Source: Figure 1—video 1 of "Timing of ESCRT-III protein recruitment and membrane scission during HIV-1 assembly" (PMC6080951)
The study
The authors image single HIV-1 virus-like particles assembling at the plasma membrane of living cultured human cells, and compare the timing of Gag assembly, membrane bending, ESCRT-III/VPS4 recruitment and separation of the particle from the cell (scission).

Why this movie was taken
It shows the scission assay at whole-cell scale. HEK293T cells (per the methods) express untagged Gag, Gag-pHluorin (left; viral structural protein with a pH-sensitive GFP, dimmer at lower pH) and mCherry-CHMP4B (right; an ESCRT-III protein). Both panels show the same field, in TIRF, which lights only a thin layer next to the glass. The medium is switched between 0 and 10% CO2 every 10 s to change cytoplasmic pH; a site's response to switching is used to judge whether its interior is still connected to the cytoplasm. Puncta of Gag-pHluorin are assembling particles. The printed clock (min:s) runs from 00:00 to 58:13. No scale bar is visible; the displayed frame interval is uncertain.

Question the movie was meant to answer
How do the Gag-pHluorin and CHMP4B signals at the cell surface change over time while CO2 is switched, and where?

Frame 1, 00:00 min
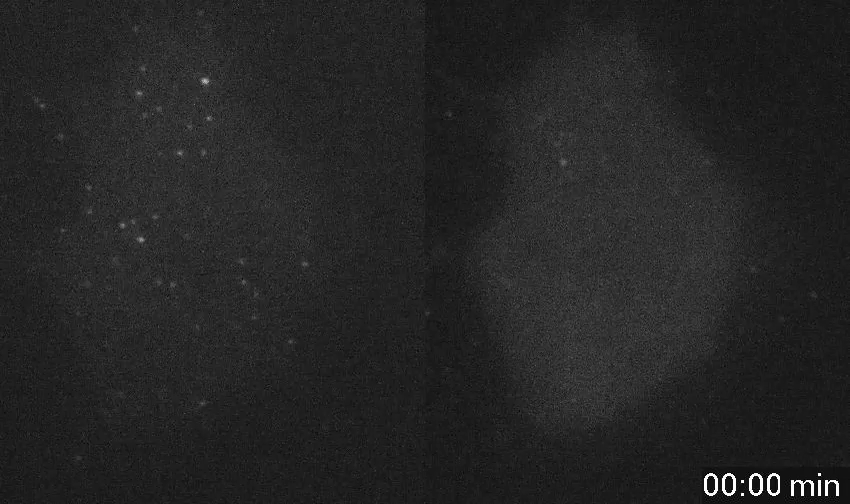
At the base of this HEK293T cell, HIV-1 Gag is being assembled into virus-like particles. Gag made in the cytosol binds the inner face of the plasma membrane and multimerises into a curved lattice that pushes the membrane outward into a bud. From other work, Gag's p6 region recruits TSG101 and ALIX. These bring in ESCRT-III proteins such as CHMP4B, which polymerise at the bud neck, and together with the ATPase VPS4 they drive scission. Switching CO2 will repeatedly acidify the cytosol. A bud still open to the cytoplasm should dim and recover with it, and a change in that response would mark the neck's closure.

At the start, roughly two to three dozen Gag-pHluorin puncta of unequal brightness stand over a weak cytosolic haze, so assembly has probably begun, with sites holding different amounts of Gag. A few lie beyond the cell's CHMP4B footprint and may be released particles on the glass or belong to a neighbour. CHMP4B is almost entirely diffuse, consistent with a soluble cytosolic pool. It has one distinct punctum within the footprint, without an obvious Gag partner, so most Gag sites have no detectable ESCRT-III now. One frame cannot tell open buds from severed ones.

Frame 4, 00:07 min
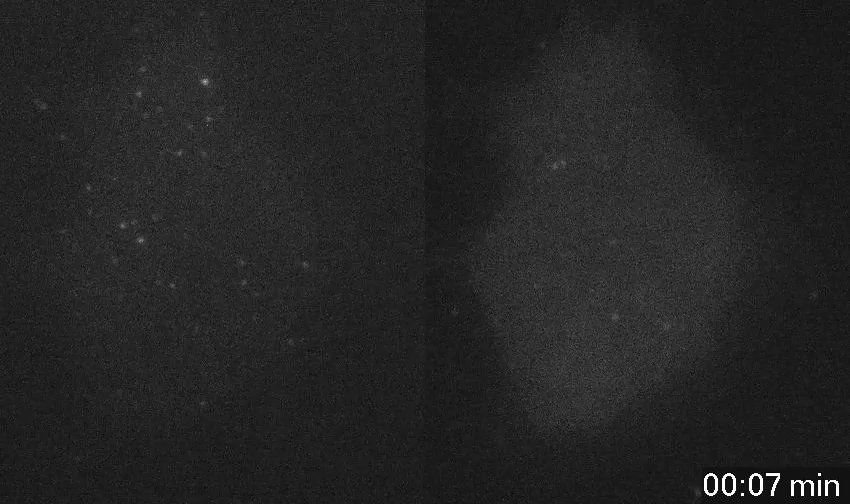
Over these seven seconds most Gag-pHluorin sites dim while staying in place, which fits a first acid phase of the CO2 cycle. CO2 crosses the membrane, forms carbonic acid and lowers cytosolic pH, quenching pHluorin in the cytosol and in any bud still open to it. That is faster than a Gag lattice would be expected to disassemble, so Gag loss is unlikely. One step cannot exclude bleaching or slight defocus; recovery in the next phase would. Faint sites beyond the cell's footprint also dim, so dimming alone does not yet prove an open neck.

The diffuse CHMP4B shows no comparable drop, as expected for pH-tolerant mCherry. CHMP4B now forms a close pair where there was one punctum, plus a few puncta in the lower half of the cell. None clearly overlaps a Gag site, so these are probably mobile endosomal or other ESCRT-III assemblies entering the TIRF layer rather than recruitment to buds.

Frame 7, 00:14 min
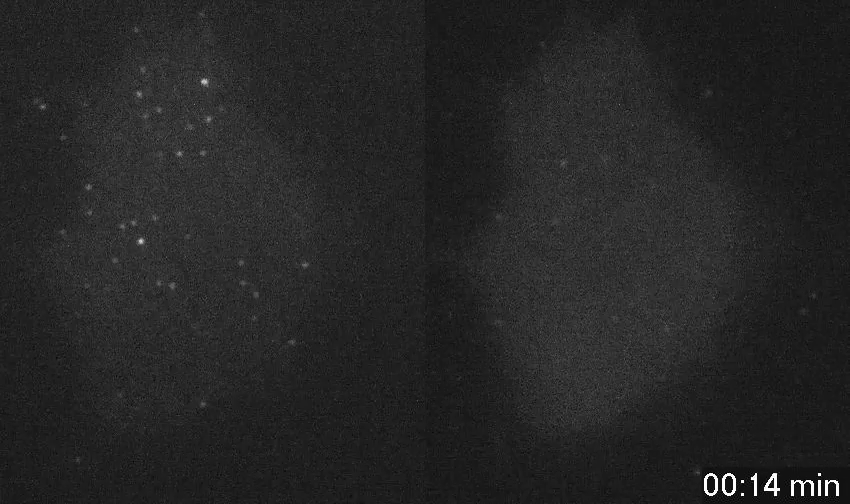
The cytosol is probably returning toward its resting pH as CO2 falls, relieving the quenching of Gag-pHluorin. Most sites dimmed at 00:07 are brighter again at the same positions, and the cytosolic haze has roughly doubled, enough to show the cell's outline. Recovery of the haze along with the puncta favours a reversible pH effect over bleaching or Gag loss. A focus change is unlikely, because the puncta keep the same width while they brighten and the CHMP4B haze barely moves. Faint sites beyond the footprint recover too. CO2 crosses any membrane, so one cycle cannot sort open buds from closed ones. One site beside the bright lower-left punctum has dimmed instead, but a single step is too little to call this scission.

Diffuse CHMP4B stays nearly steady. Its earlier pair is now a single weak punctum, the lower puncta have faded, and new faint spots appear near the edges, supporting mobile or short-lived assemblies. None convincingly marks a Gag site, so ESCRT-III recruitment to buds is not yet evident.

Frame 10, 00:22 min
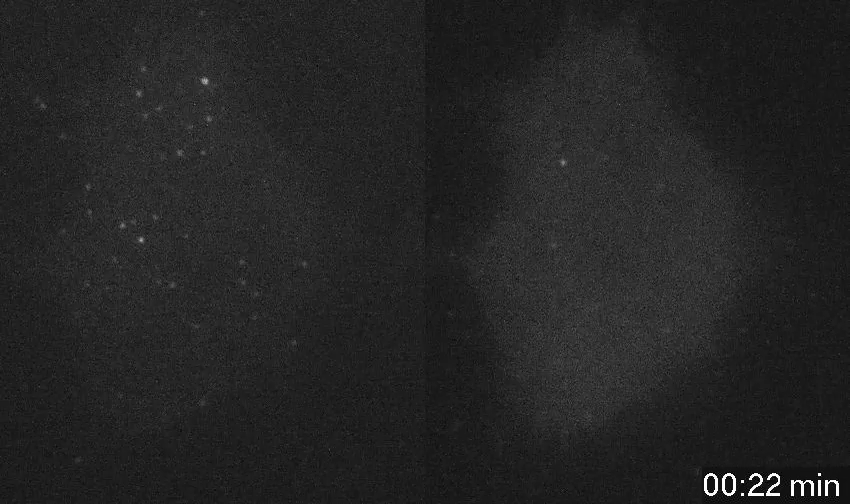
The cytosol has probably been acidified again by the next high-CO2 phase. Most Gag-pHluorin sites dim in place and the cytosolic haze drops by almost half with them, as at 00:07. This second dip after a recovery strengthens the case for reversible pH quenching over bleaching or loss of Gag. The puncta keep their width and the CHMP4B haze is steady, so focus is not the cause. Sites just outside the bright CHMP4B footprint weaken too. A weak CHMP4B signal extends under them, so they are more likely buds on the cell's thin margin than released particles.

The site beside the bright lower-left punctum brightens while its neighbours dim, having done the reverse at 00:14. Its Gag therefore did not simply leave. Its pH may be following the cycle differently, perhaps because its interior is isolated from the cytosol, but particle movement or noise could mimic this, and many cycles would be needed to tell.

Diffuse CHMP4B stays steady, as the pH-tolerant mCherry should. Its upper punctum strengthens in place but has no matching Gag site, so it is probably an endosomal or other ESCRT-III assembly. Most of the faint edge spots fade, and recruitment to buds is still not evident.

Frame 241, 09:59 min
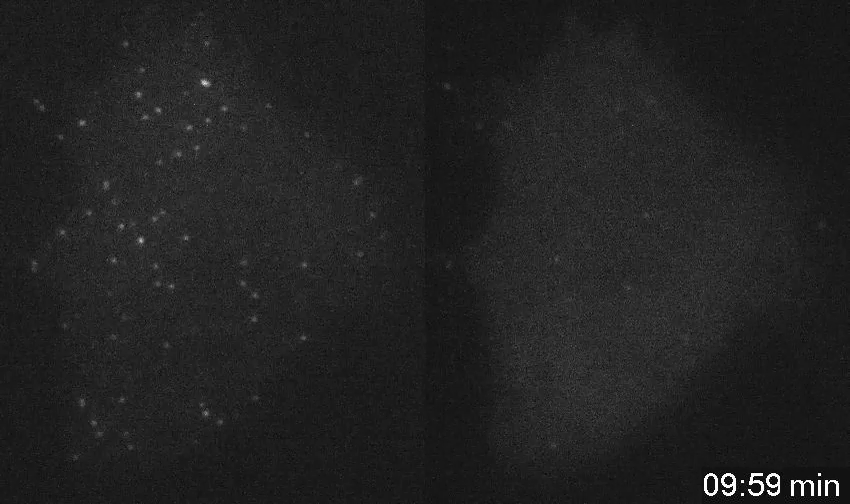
Over nearly ten minutes, this cell has started Gag assembly at many new sites while older sites persist. About 75 Gag-pHluorin sites now stand out against about 45 in the first minute, including new groups toward the lower edge and right margin. pH phase cannot explain the gain, because the haze and most sites keep cycling every 20 s yet sites outnumber those of 00:22 even when dimmed. The CHMP4B footprint has grown by about a fifth, rightward and downward, so some marginal sites may simply have come into TIRF range.

The bright lower-left punctum followed the cytosol at first, but near 05:30 it stops dimming and recovering and keeps most of its Gag. CHMP4B appears on it near 02:50 and again for some 20 s near 05:30. A retained lattice that no longer senses cytosolic pH is the expected signature of a severed neck, so ESCRT-III probably acted here.

The strong upper CHMP4B punctum is gone, supporting a transient assembly unrelated to Gag. Near the lower edge, a CHMP4B spot, absent at 09:37 but present from 09:44, overlaps a Gag site already there. This is another candidate for ESCRT-III arriving at a bud. Most Gag sites still lack detectable CHMP4B, as expected if recruitment is brief and unsynchronised.

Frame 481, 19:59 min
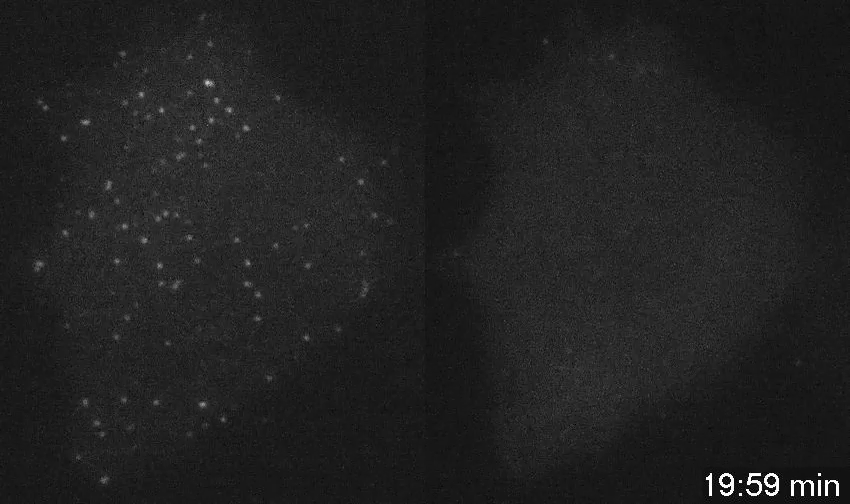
This cell is still starting new Gag lattices. About 105 Gag-pHluorin sites now lie at its base, and they outnumber those at 09:59 even when the CO2 cycle dims them. New sites appear in the upper cluster, the formerly sparse centre, and along the right and lower edges. Several older sites are brighter, consistent with continued Gag addition. Most established sites stay put, as anchored buds or trapped particles would.

Most sites still dim and recover with the cytosol, but about one in five does not, including the bright left-of-centre site that had already stopped responding. In this interval at least half a dozen sites change from following the cycle to ignoring it, as expected when a bud's neck is severed. In most of them CHMP4B appears briefly in the preceding minute or two. The lower-edge candidate is one: its CHMP4B fades after 10:00, its pH response is lost by about 10:25, and its Gag then dims to a faint remnant.

Near the top, a stationary CHMP4B punctum, present since 19:36, now overlaps a Gag site absent at 09:59. That bud was still following the cycle, so ESCRT-III is there before any closure. Other CHMP4B spots at the margins lack Gag partners. The slightly weaker diffuse CHMP4B probably reflects mCherry bleaching.

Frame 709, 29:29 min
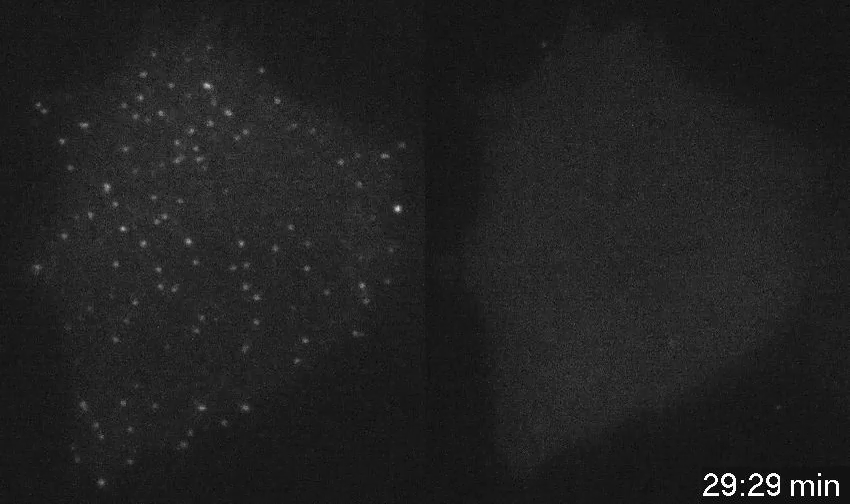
This cell is still starting more Gag lattices than it loses. Roughly 130 to 140 Gag-pHluorin sites are now visible, with additions in the upper cluster, the centre and along the right and lower edges. The cytosolic haze has advanced toward the upper right, so some marginal sites may have entered the TIRF layer as the cell spread.

The haze and most puncta still dim and recover together. At least five more sites lose that response in this interval, four of them around a brief CHMP4B signal. The site near the top is the clearest: CHMP4B peaks on it shortly before 20:00 and fades, the pH response ends at about 20:20, and its Gag then falls to roughly half but remains in place. That order fits ESCRT-III arriving at the neck, scission, and a particle left trapped under the cell. Bleaching without fresh Gag, or a changed interior pH, could explain the later dimming.

At the right margin, a faint site brightens about fivefold between 23:30 and 24:45 while shifting slightly, and now outshines all others. It still follows the pH cycle as fully as the cytosol does, so its interior is connected and it is not a released or captured particle. Clustered buds or an edge fold settling into the TIRF layer would fit.

CHMP4B is otherwise diffuse, and the bright right-margin site has no CHMP4B partner.

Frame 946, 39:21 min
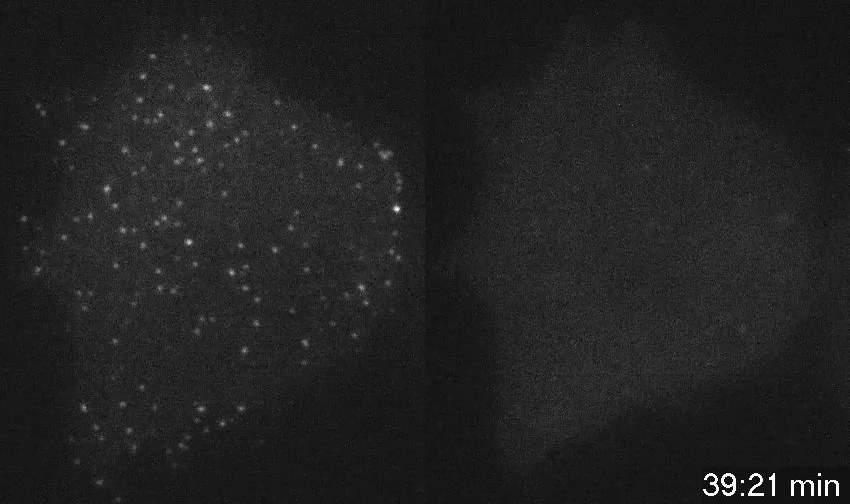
This cell is still adding Gag lattices at an undiminished pace of roughly three a minute net. About 170 Gag-pHluorin sites are visible, and most interior sites have held their positions for ten minutes. The clearest additions are at the margins: a row flanking the very bright right-edge site, a few on the left, and some near the lower tip. These may be new assemblies, or sites brought into the TIRF layer by edge movement.

One central site is now among the brightest, consistent with continued Gag addition. It still dims and recovers with the cytosolic haze, as does the right-edge site, so both remain open to the cytosol and brightness alone does not indicate a closed neck. Roughly a quarter of measurable sites no longer follow the cycle. At least seven lost the response in this interval, most soon after a brief CHMP4B signal. In the upper left interior, for example, CHMP4B peaks near 36:36 as a bud stops responding. Several of these sites then fade without vanishing, so part of the dimming among older sites follows neck closure and is not loss of an open lattice.

CHMP4B remains mostly diffuse, and slightly brighter than at 29:29, so bleaching no longer dominates; continued expression or closer contact with the glass could offset it. A faint right-side spot persists for several frames without a Gag partner.

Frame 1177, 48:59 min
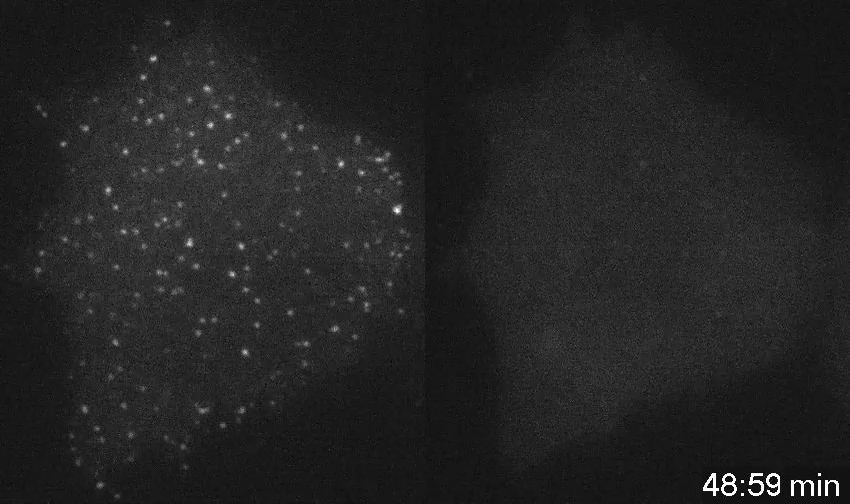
This cell is still gaining Gag lattices faster than it loses them. About 205 Gag-pHluorin sites are visible, some 35 more than at 39:21, with new ones in the upper interior as well as crowded along the upper-right margin. The interior additions are better evidence for new assembly, because the margin shows some outward shift and may bring existing sites into TIRF range.

The haze and most puncta still dim and recover together, so the cytosol is still responding to CO2. At least five sites lose that response in this interval, three of them near a brief CHMP4B signal. One is a fairly bright site right of centre. A faint CHMP4B signal touches it near 39:45, it stops following the cycle at about 40:30, and its Gag drops by about a third near 42:00, as a dimmer spot separates beside it. Neck closure followed by particle movement explains this better than loss of an open lattice. The right-edge site remains brightest, still follows the cytosol and now looks elongated, favouring a cluster over one particle.

In the upper interior, CHMP4B gathers over about half a minute, peaking near 48:50, on a Gag site that was barely detectable at 39:21 and has since grown. This fits ESCRT-III arriving late, after most of the Gag has assembled. The bud still follows the pH cycle, so its neck has not visibly closed.

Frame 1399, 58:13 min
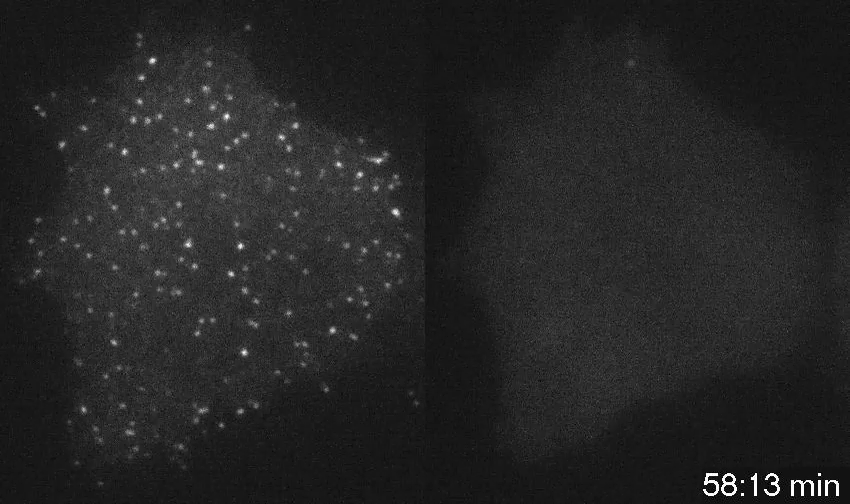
This cell is still adding Gag lattices, perhaps a little more slowly. About 230 Gag-pHluorin sites are visible against about 205 at 48:59, and crowding hides some, so a balance between gain and loss is not shown. Most keep their positions. A few interior sites are new, while some at the upper and lower tips have faded or gone, through release, lattice loss or edge withdrawal. Gag sites on the upper-right margin have merged into a short arc, probably particles crowded along a membrane fold or edge. A faint pair beyond the lower-right edge follows the pH cycle and lies over a weak CHMP4B signal, so it probably belongs to a neighbouring cell and is not released.

The haze and most puncta still dim at 58:06 and recover by 58:13, so the pH response persists after nearly an hour. About one site in five ignores it. At least four sites stopped responding in this interval, without a CHMP4B signal strong enough to detect, so visible recruitment is not seen at every closure.

Near the top, CHMP4B appears faintly at 58:06 and strengthens at 58:13, nearly overlapping a Gag site already visible at 57:58 that had been growing for many minutes. This order fits late ESCRT-III recruitment to a bud, but the movie ends before scission at this site could be judged.

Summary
HIV-1 Gag polymerises under the plasma membrane and bends it into buds. In other work, CHMP4B visits HIV buds briefly (about 45 s), 1–10 min after assembly completes [PMC7551432]. CO2 pulses acidify the cytosol and quench Gag-pHluorin, so a bud's response reports its connection to the cytoplasm. Here the haze cycled every 20 s throughout, from 00:00–00:22 to 58:06–58:13, while diffuse CHMP4B did not.

The cell went from about 45 Gag sites in the first minute to about 105 at 19:59, 170 at 39:21 and 230 at 58:13, a fairly steady net gain of about three a minute. Interior additions favour new assembly; marginal ones may partly reflect spreading, since the CHMP4B footprint grew by over a third by 39:21. Most interior sites stayed put.

Sites fall into two groups: most follow the cytosol almost fully, and about a fifth barely respond. Individual sites switch from the first state to the second, the signature of neck closure. Diffuse CHMP4B fell by about a fifth over 20 minutes, probably by bleaching, then rose most of the way back.

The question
The movie answers most of it. Gag sites accumulate across the cell base and later crowd the right margin, and most cycle with cytosolic pH. CHMP4B shows no matching cycle, only brief, unsynchronised puncta.

The two signals are ordered. By a strict test 31 tracked sites lost their pH response, with one apparent reverse change. In a broader set of 48, 29 had CHMP4B within about two minutes before to half a minute after the loss, typically half a minute before it, against about 4% of comparison windows at the same sites. Good examples are the lower-left site (05:30), the lower edge (CHMP4B from 09:44, response lost by about 10:25) and the site near the top (CHMP4B 19:36–20:06, response lost about 20:20). These show Gag assembly, CHMP4B and loss of pH response in that order, consistent with ESCRT-III-driven scission.

Limits remain. Frames 7.5 s apart date closure only to within tens of seconds, some closures have no detectable CHMP4B, and loss of response does not show the particle leaving. At 58:06–58:13 CHMP4B has just arrived and the outcome is not seen.

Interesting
1. The brightest right-edge site did not build up slowly. A weak signal there at about 20–22 minutes nearly fades, then brightens about fivefold between 23:30 and 24:45. It follows the pH cycle almost fully for the next half hour, so it is open to the cytosol and not a captured particle. Clustered buds on an edge fold entering the TIRF layer could explain it. Confidence is high for the connection and low for the structure; correlative electron microscopy could test it.

2. Gag haze is about three times stronger at 58:13 than at 00:14, both recovered phases, although assembly continues. CHMP4B haze rose only about a fifth after 20 minutes, so closer contact explains little of this. Gag synthesis probably outpaces incorporation. Confidence is moderate. A pH-insensitive Gag tag and a membrane marker would help.

3. After losing their response, many sites fade to roughly half within ten minutes and then nearly level off, while others barely fade. One in the upper interior closed near 21:00, stayed dim, then brightened from about 48:00 as its pH response returned. A second bud beside the first particle would fit, though other work rarely saw repeated assembly at one site [PMC2766258]. Confidence is low; super-resolution imaging would test it.

4. Some CHMP4B puncta lack Gag, notably the upper one at 00:00–00:22. They may be ESCRT-III on endosomes or at membrane repair sites. Confidence is low. Endosomal markers, and cells without Gag, would test this.

